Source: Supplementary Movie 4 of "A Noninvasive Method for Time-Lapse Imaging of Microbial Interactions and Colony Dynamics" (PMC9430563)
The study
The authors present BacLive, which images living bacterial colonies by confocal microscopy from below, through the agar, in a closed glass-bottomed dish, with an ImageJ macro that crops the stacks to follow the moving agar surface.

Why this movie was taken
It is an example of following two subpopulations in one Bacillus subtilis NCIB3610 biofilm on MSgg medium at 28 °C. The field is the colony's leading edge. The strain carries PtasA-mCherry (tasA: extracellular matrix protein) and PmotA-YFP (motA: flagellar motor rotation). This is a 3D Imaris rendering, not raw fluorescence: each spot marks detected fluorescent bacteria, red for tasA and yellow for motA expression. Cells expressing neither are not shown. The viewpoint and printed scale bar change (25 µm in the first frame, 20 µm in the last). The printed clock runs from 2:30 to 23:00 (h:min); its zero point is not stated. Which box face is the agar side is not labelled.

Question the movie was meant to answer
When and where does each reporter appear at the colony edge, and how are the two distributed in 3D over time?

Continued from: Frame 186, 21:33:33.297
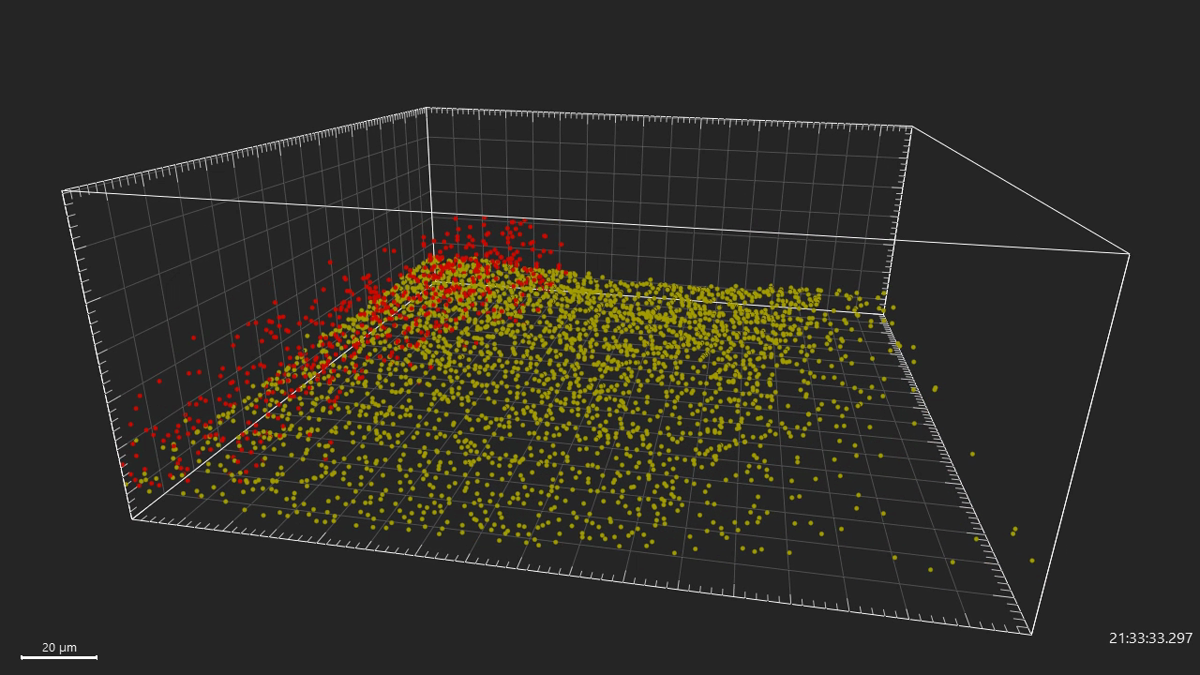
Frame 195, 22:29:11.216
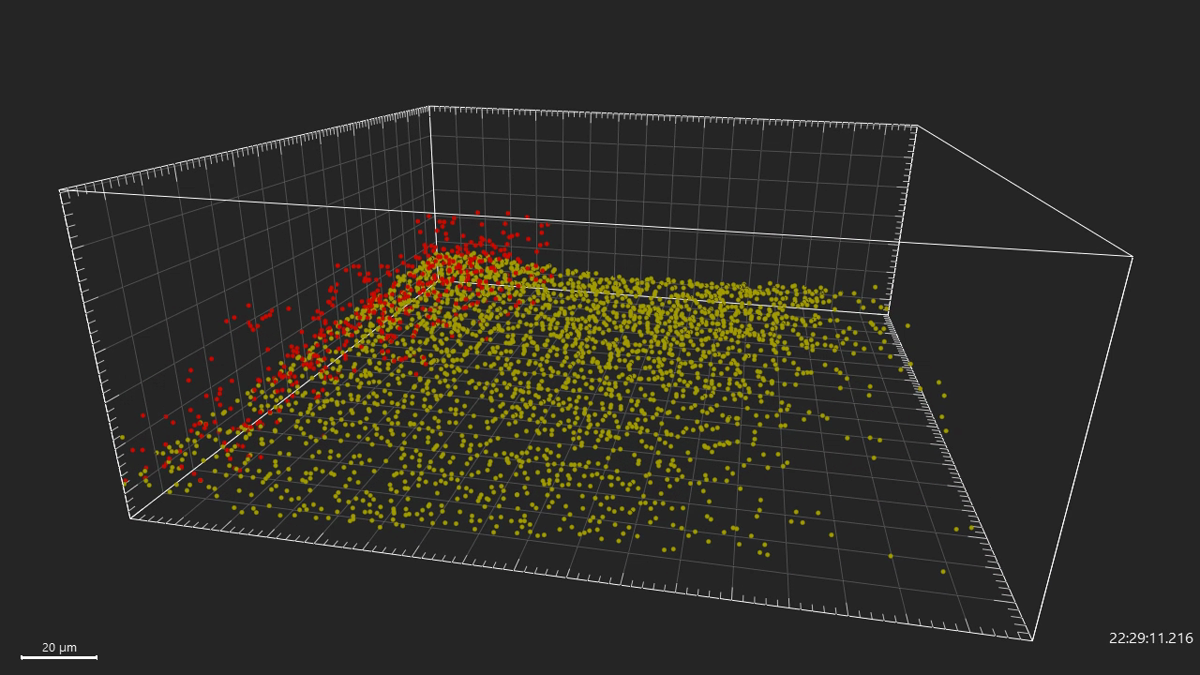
The colony edge makes one more growth-driven step, between 21:52 and 22:04, and the tasA-expressing belt is reduced to a narrow, raised strip along the leading side. Its inner limit moves forward by perhaps 5 µm, and tasA-positive cells become fewer at the near end, leaving settled motA-expressing cells behind. This again fits movement out of the volume without matching replacement. Small groups of tasA-positive cells still stand high above the middle of the leading edge, and the far cap keeps its height while its inner edge retreats slightly. That makes exit more likely than the flattening I considered earlier.

MotA-positive cells remain dense centrally and at the far side, but the sparse entry-side zone loses about another quarter of its motA-positive cells and extends slightly inward, with very few near its near corner. This supports a lasting third zone, in which cells may have lowered motA expression or simply be poorly detected. Almost no tasA-positive cells appear there, so lower motA detection is not being matched by tasA activation.

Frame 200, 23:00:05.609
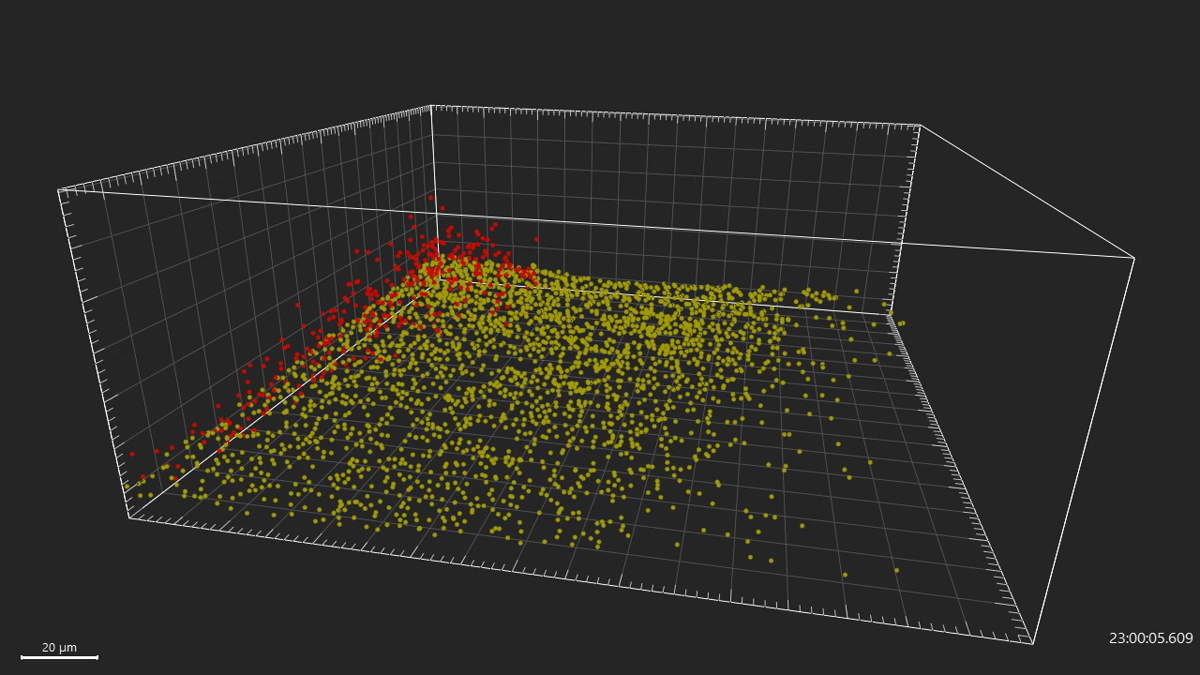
The colony edge keeps carrying its tasA-expressing cells out of the volume, leaving mainly motility-gene expression in the ground behind. In two updates, by about 22:35 and 23:00, the tasA-positive strip narrows by perhaps another 5 µm and thins. Its high cells are lost at the near end in the first update and above the middle of the leading edge mostly in the second, while the far cap stays tall and lies over motA-positive cells. Exit still fits best, though local flattening in the middle is again possible.

The sparse entry-side zone spreads a little further inward, and motA-positive cells there fall by almost half, including at its far end. Those left do not move, supporting a lasting local change from lowered motA expression, another cell state or poorer detection. Almost no tasA-positive cells appear there.

Across the movie, motA expression is detected first, tasA expression joins within about half an hour, and the tasA-rich belt then travels forward, mostly uppermost, with motA-positive cells beneath and behind. TasA-positive cells move forward with the front zone while motA-positive cells behind stay put, so growth-driven transport explains part of this. The belt's rear limit outpaces its cells, so loss of detectable tasA expression there probably contributes. In other NCIB 3610 colonies on MSgg, a tapA reporter is likewise strongest at the periphery and a motility reporter mainly in the interior (PMC8609973).

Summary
Genetically identical *B. subtilis* cells divide labour: some express motility genes (motA) and others matrix genes (tasA). From other work, SinR represses tasA until Spo0A-induced SinI antagonises it. Here, about two dozen motA-positive cells are present at 2:30; the first tasA-positive cell is detected near 3:00. By 7:32 the edge is a mixed, raised community with motA-positive cells mostly in front. It keeps advancing at roughly 10-15 µm per hour, a pace that growth and pushing could produce without swimming. By 10:01 a tasA-rich belt follows a thin motA-led margin; by 13:31 tasA-positive cells help lead the near end. Between updates, tasA-positive cells shift forward by about 6-8 µm per hour, whereas motA-positive cells behind the belt, where their motion can be resolved from about 11:30, stay put. The belt therefore slides away from a settled motA-expressing region, which is not fed by inflow. The front crosses the near floor edge by 17:01. As the belt leaves, tasA-positive numbers fall from about 19:30, and from about 18:30 motA-positive cells thin on the entry side without moving. Growth-driven transport accounts for part of the belt's travel; its rear limit moves somewhat faster than its cells, so loss of tasA signal there probably adds to it.

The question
Partly answered. The order of detection is clear: motA by 2:30, tasA about half an hour later, although mCherry maturation may delay detection and the clock's zero is unstated. The distribution is also clear for detected cells: 7:32 shows a mixed edge, 13:31 and 18:34 show a tasA-rich front over and among motA-positive cells, and 23:00 shows mainly motA-positive cells behind a narrow tasA-positive strip. TasA-positive cells tend to lie highest, at least 20-30 µm up at the leading side around 19:00, over motA-positive cells near 10 µm. That is probably away from the agar, though that side is unlabelled. The layout agrees with other NCIB 3610 colonies on MSgg, where a tapA reporter marks the periphery and a motility reporter mainly the interior (PMC8609973). Why the pattern arises remains open, because negative cells, intensities, lineages and depth-dependent signal loss are not shown.

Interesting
First, the tasA-rich belt travels with the front while the motA-positive cells behind it do not move. I am confident of this pattern for detected cells. It suggests an active, pushed front zone ahead of a settled interior. Whether cells at the belt's rear switch tasA off, or are only lost from detection, is unknown. Lineage tracking, photoconverting belt cells, and vertical sections with a constitutive reporter would separate these.

Second, tasA-positive cells help lead the fast near end around 13:31. Matrix-driven osmotic swelling might aid spreading, but this is speculative. From other work, matrix mutants, especially *epsH*, expand more slowly than NCIB 3610 at the chain-forming edge (PMC9486643). Comparing edge speed in *eps*, *tasA*, *hag* and *motA* mutants here would test the roles of matrix and motility.

Third, motA-positive cells become sparse on the entry side from about 18:30, without moving and without tasA-positive cells replacing them. Lowered motA expression, a later state such as sporulation, or poorer detection could explain it. The thinning is clear, its meaning uncertain. Constitutive and sporulation reporters with depth calibration would help.

